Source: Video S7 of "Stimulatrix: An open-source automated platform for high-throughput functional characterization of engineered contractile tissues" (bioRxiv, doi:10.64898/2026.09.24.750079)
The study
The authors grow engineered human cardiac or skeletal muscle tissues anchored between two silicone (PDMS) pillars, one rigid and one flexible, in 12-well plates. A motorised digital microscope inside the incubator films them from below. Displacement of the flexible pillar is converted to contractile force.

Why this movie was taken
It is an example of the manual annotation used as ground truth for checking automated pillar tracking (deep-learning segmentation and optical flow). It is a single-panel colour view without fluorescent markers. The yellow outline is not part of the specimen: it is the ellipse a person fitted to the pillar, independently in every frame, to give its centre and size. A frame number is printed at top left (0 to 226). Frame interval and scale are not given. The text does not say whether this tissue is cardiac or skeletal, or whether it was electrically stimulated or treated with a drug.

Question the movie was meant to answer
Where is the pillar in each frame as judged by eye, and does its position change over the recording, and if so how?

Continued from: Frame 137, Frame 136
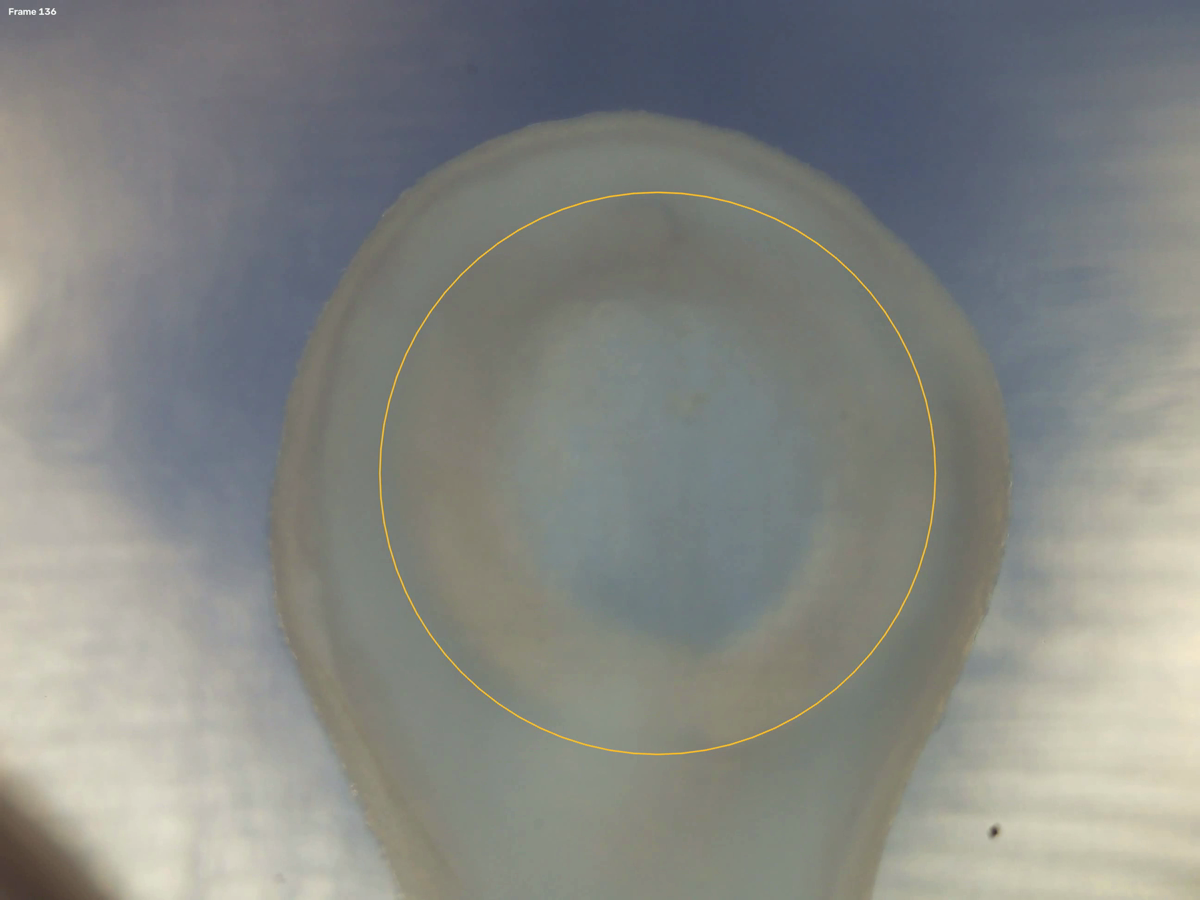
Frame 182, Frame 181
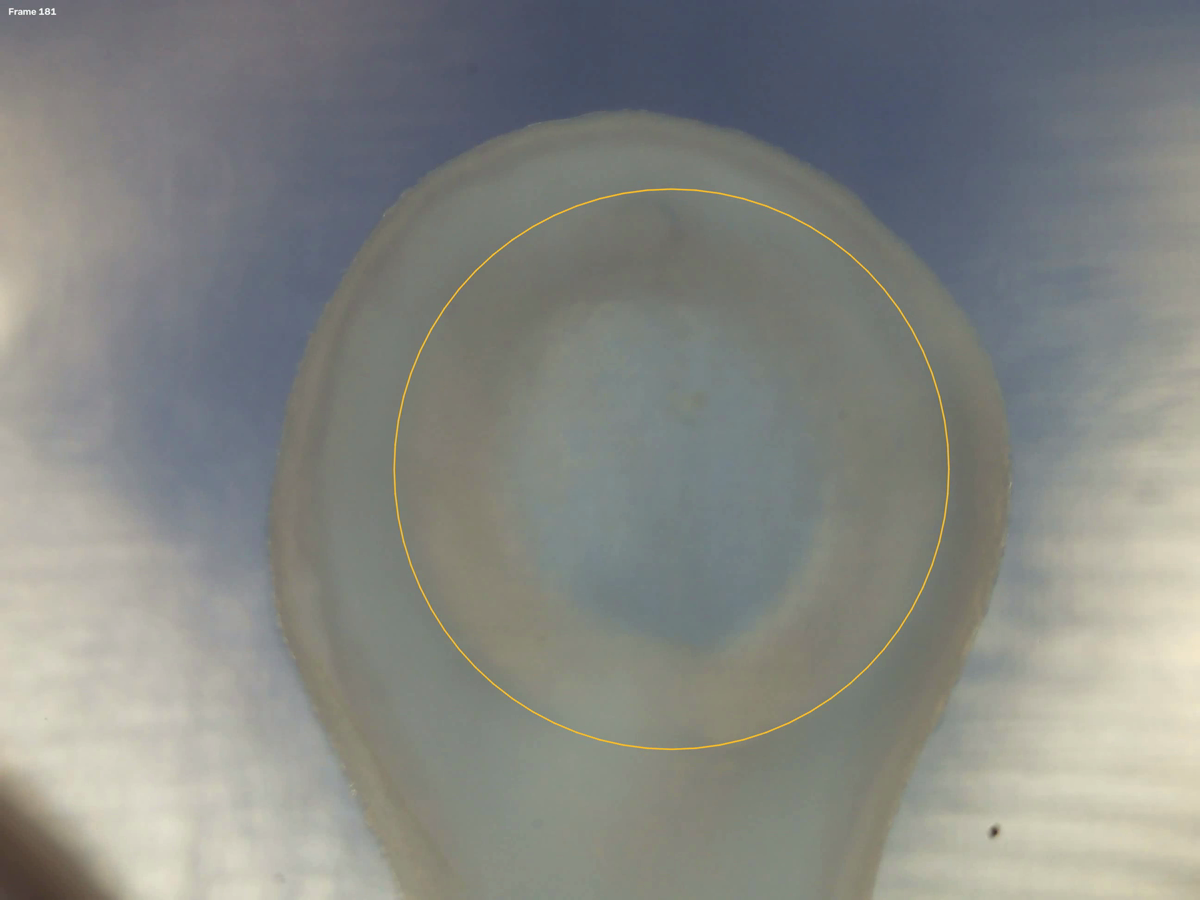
The muscle tissue twitches twice more and returns to the same resting state, with no visible loss of anchorage or added resting tension since frame 136. Cap and pale centre start inward at 143, peak near 147 and are back by about 153. They rest through 165, are slightly inward at 166, farthest along the band near 170 and mostly back by 174, with a small remainder lost by 177. This fits rapid calcium-driven force followed by reuptake and cross-bridge detachment, with the bent pillar's recoil re-stretching the tissue.

The four beats peaking at 102, 125, 147 and 170 are evenly spaced, 22–23 frames apart, and move the cap equally far, so each twitch probably recruits about the same active force. Paced or fairly regular spontaneous beating is plausible; the earlier 38-frame gap is so far the only break.

At the peak near 170 the fitted ellipse travels only about 70% as far as the pale centre, although it follows the tissue closely in the beat near 147. This is probably annotation error at the blurred pillar edge, and would underestimate the later beat's force.

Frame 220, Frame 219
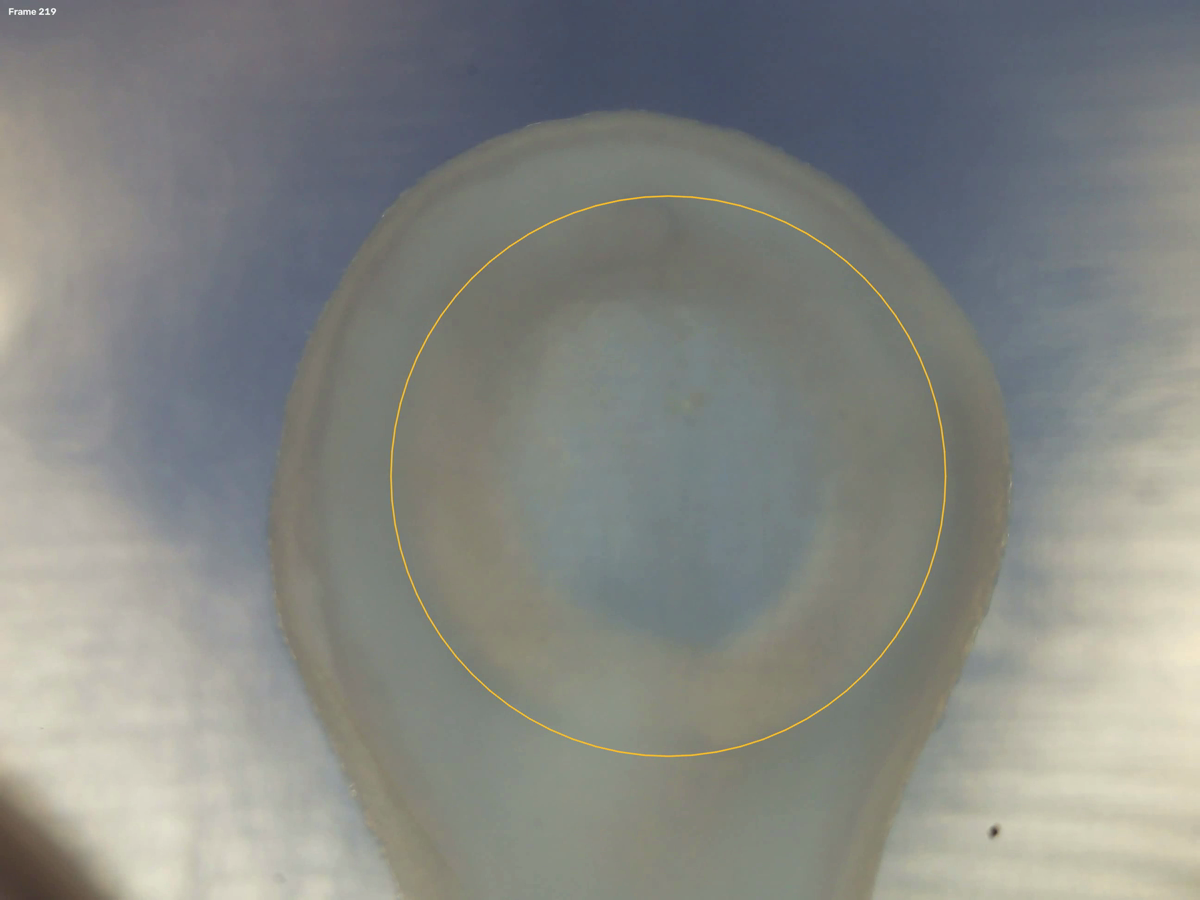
The muscle tissue contracts once early in this interval and then enters a long rest. Cap and pillar start inward at 189, are farthest along the band near 192–193 and are back by about 199; from 200 to 219 cap, flanks and pale pillar centre hold still and match their frame 181 positions. Resting tension and anchorage therefore look unchanged, with the pillar's elastic recoil balanced by the tissue's passive pull and probably little cross-bridge cycling.

That beat came 22–23 frames after the one at 170, on the usual spacing, so the next was due near 215. The tissue is quiet then and still quiet at 219, so this is a second pause, like the one between 42 and 80. Regular beating broken by occasional pauses could reflect a spontaneous pacemaker that resets, irregular stimulation or missed capture.

The ellipse keeps its size but sits nearer the band than at 181 although the tissue has not moved, so this is probably annotation scatter; along the pulling axis, it would read as false force.

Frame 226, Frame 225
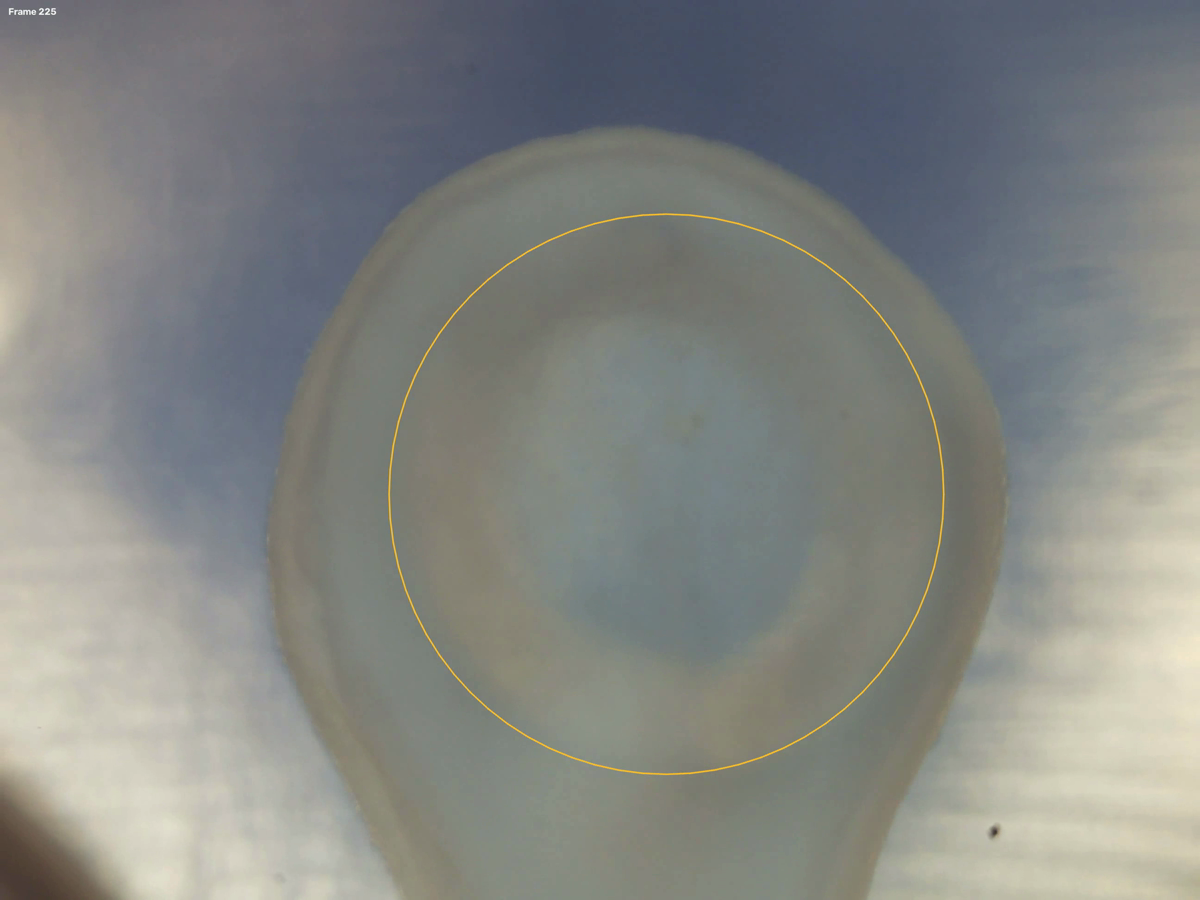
The muscle tissue has begun another contraction, ending the long pause. Cap and pillar rest through frame 223, edge inward by 224 and move clearly along the band by 225, while the debris beside the tissue stays put. This slow first step and larger second one match the first beat's onset at 15–16, so activation probably again follows a calcium rise that recruits cross-bridges faster than the pillar's recoil can resist. Force is still rising and the peak is not yet seen.

The ellipse keeps its size and advances about as far as the cap and pale centre, so here the annotation follows the real displacement, and grip on the pillar holds.

This contraction starts about 35 frames after the start of the previous one, against 22–23 frames for most beats and about 38 for the earlier pause, assuming evenly timed frames. The two pauses differ in length and neither is twice the usual interval, so a single dropped beat under fixed pacing does not explain them. Irregular spontaneous beating fits, but irregular stimulation is not excluded. Throughout the recording, the pillar has made repeated, reversible excursions from a stable resting position.

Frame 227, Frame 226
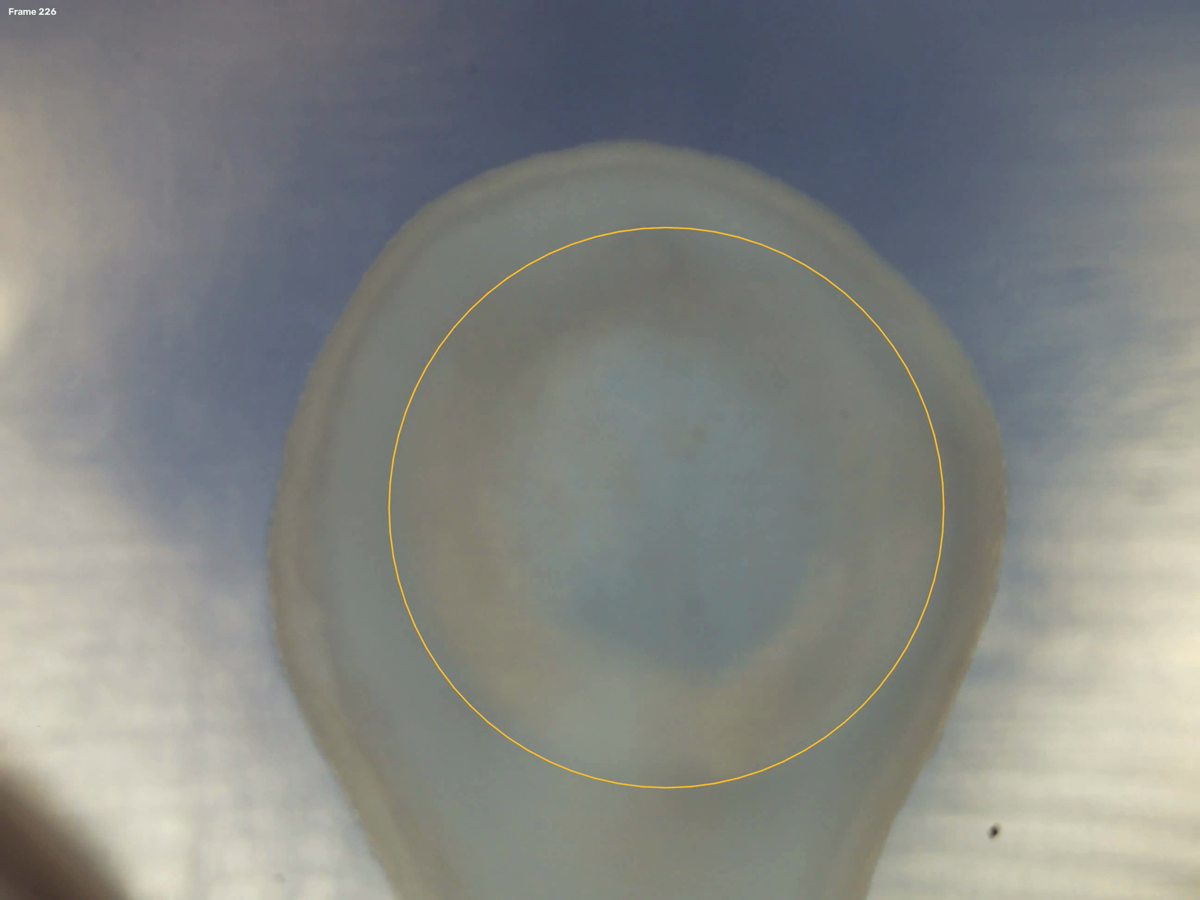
The muscle tissue is still shortening as the recording ends, pulling the pillar further along the band. Cap and ellipse advance by nearly the same distance in this single step, and the small marks within the pale centre move the same way, while the debris beside the tissue stays put. Annotation and tissue agree, so this is real displacement with no visible slippage.

Active tension is still outpacing the pillar's elastic recoil, which fits cytosolic calcium remaining high enough to keep recruiting cross-bridges. In the earlier beats the pull stalled before reversing; no stall or reversal is seen here, so this beat's peak force and relaxation are not captured.

By eye, then, the pillar does change position: it makes brief, reversible excursions along the band from a stable rest, with variable pauses. The movie shows neither lasting drift nor fused contraction, but cannot settle muscle type or what triggers the beats.

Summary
An engineered human muscle tissue grips a silicone pillar and narrows into a band, presumably leading to the second pillar. Each contraction pulls the pillar along the band. In muscle generally, calcium-activated cross-bridges make the force; as calcium is cleared, the bent pillar's recoil probably re-stretches the tissue.

The recording opens on what is probably the tail of a relaxation. Eight complete twitches follow, peaking near frames 19, 42, 80, 102, 125, 147, 170 and 192, and a ninth is still rising at 226. Most are 22–23 frames apart, broken by two longer pauses. Each moves the cap about 7% of the pillar's annotated diameter, nearly the same every time, and stays above half its peak for 4–5 frames. Rest position, grip and margin stay unchanged, with no fused contraction.

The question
The movie answers this clearly for the direction and pattern of movement, and partly for exact position. The annotated pillar stays in view and makes brief, reversible excursions along the band, with no lasting drift: between beats the cap returns to the same place within 0.1% of the pillar's diameter. The fitted ellipse follows every beat, but its resting position along the band wanders by about a third of a twitch's travel while the tissue holds still, its width changes, and at 170 it moves only about 70% as far as the pale centre. Those differences are probably annotator scatter and would read as false force. In companion movies of this same recording, a learned segmentation keeps a steady rest position, whereas a single tracked point slides along the band and does not return. Force in newtons, rate, muscle type and trigger remain unknown.

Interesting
1. The tissue pauses for about 38 frames between the beats at 42 and 80, and about 35 frames separate the starts of the last two beats, 1.5–1.7 times the usual interval. One skipped beat under fixed pacing would double it. Spontaneous pacemaker reset or conduction block could explain this, as could uneven frame capture; rat engineered heart tissue can alternate bursts of beating with inactivity, though over much longer periods [PMC4160570]. The twitch after the first pause is no larger than the others, so rest did not visibly boost force. The pauses are real in frame count; the cause is uncertain. Test with timestamps, calcium imaging and a logged stimulus.

2. The tissue pulls from 10% to 90% of its travel in about three frames and recovers almost as fast, with a small remainder lost over two or three more. The cap also trails the pale centre by about a third of a frame, in pull and recoil alike. The tail could reflect slow cross-bridge detachment, or viscous tissue and silicone. The lag could be compliant tissue dragged by the pillar, or a camera that reads its rows in turn. Moderate confidence in the timing, low in the cause. Test by rotating the camera, slowing SERCA, and releasing a bent bare pillar.

3. A blurred dark structure beside the tissue shifts its edge toward the tissue with each beat, by roughly 30% of the cap's travel, while fixed debris stays put. If it belongs to the pillar mount, contraction may load more than the pillar, biasing force; a moving shadow is equally possible. Low confidence in cause. Test by focusing on it, tracking it, and blocking contraction with blebbistatin.

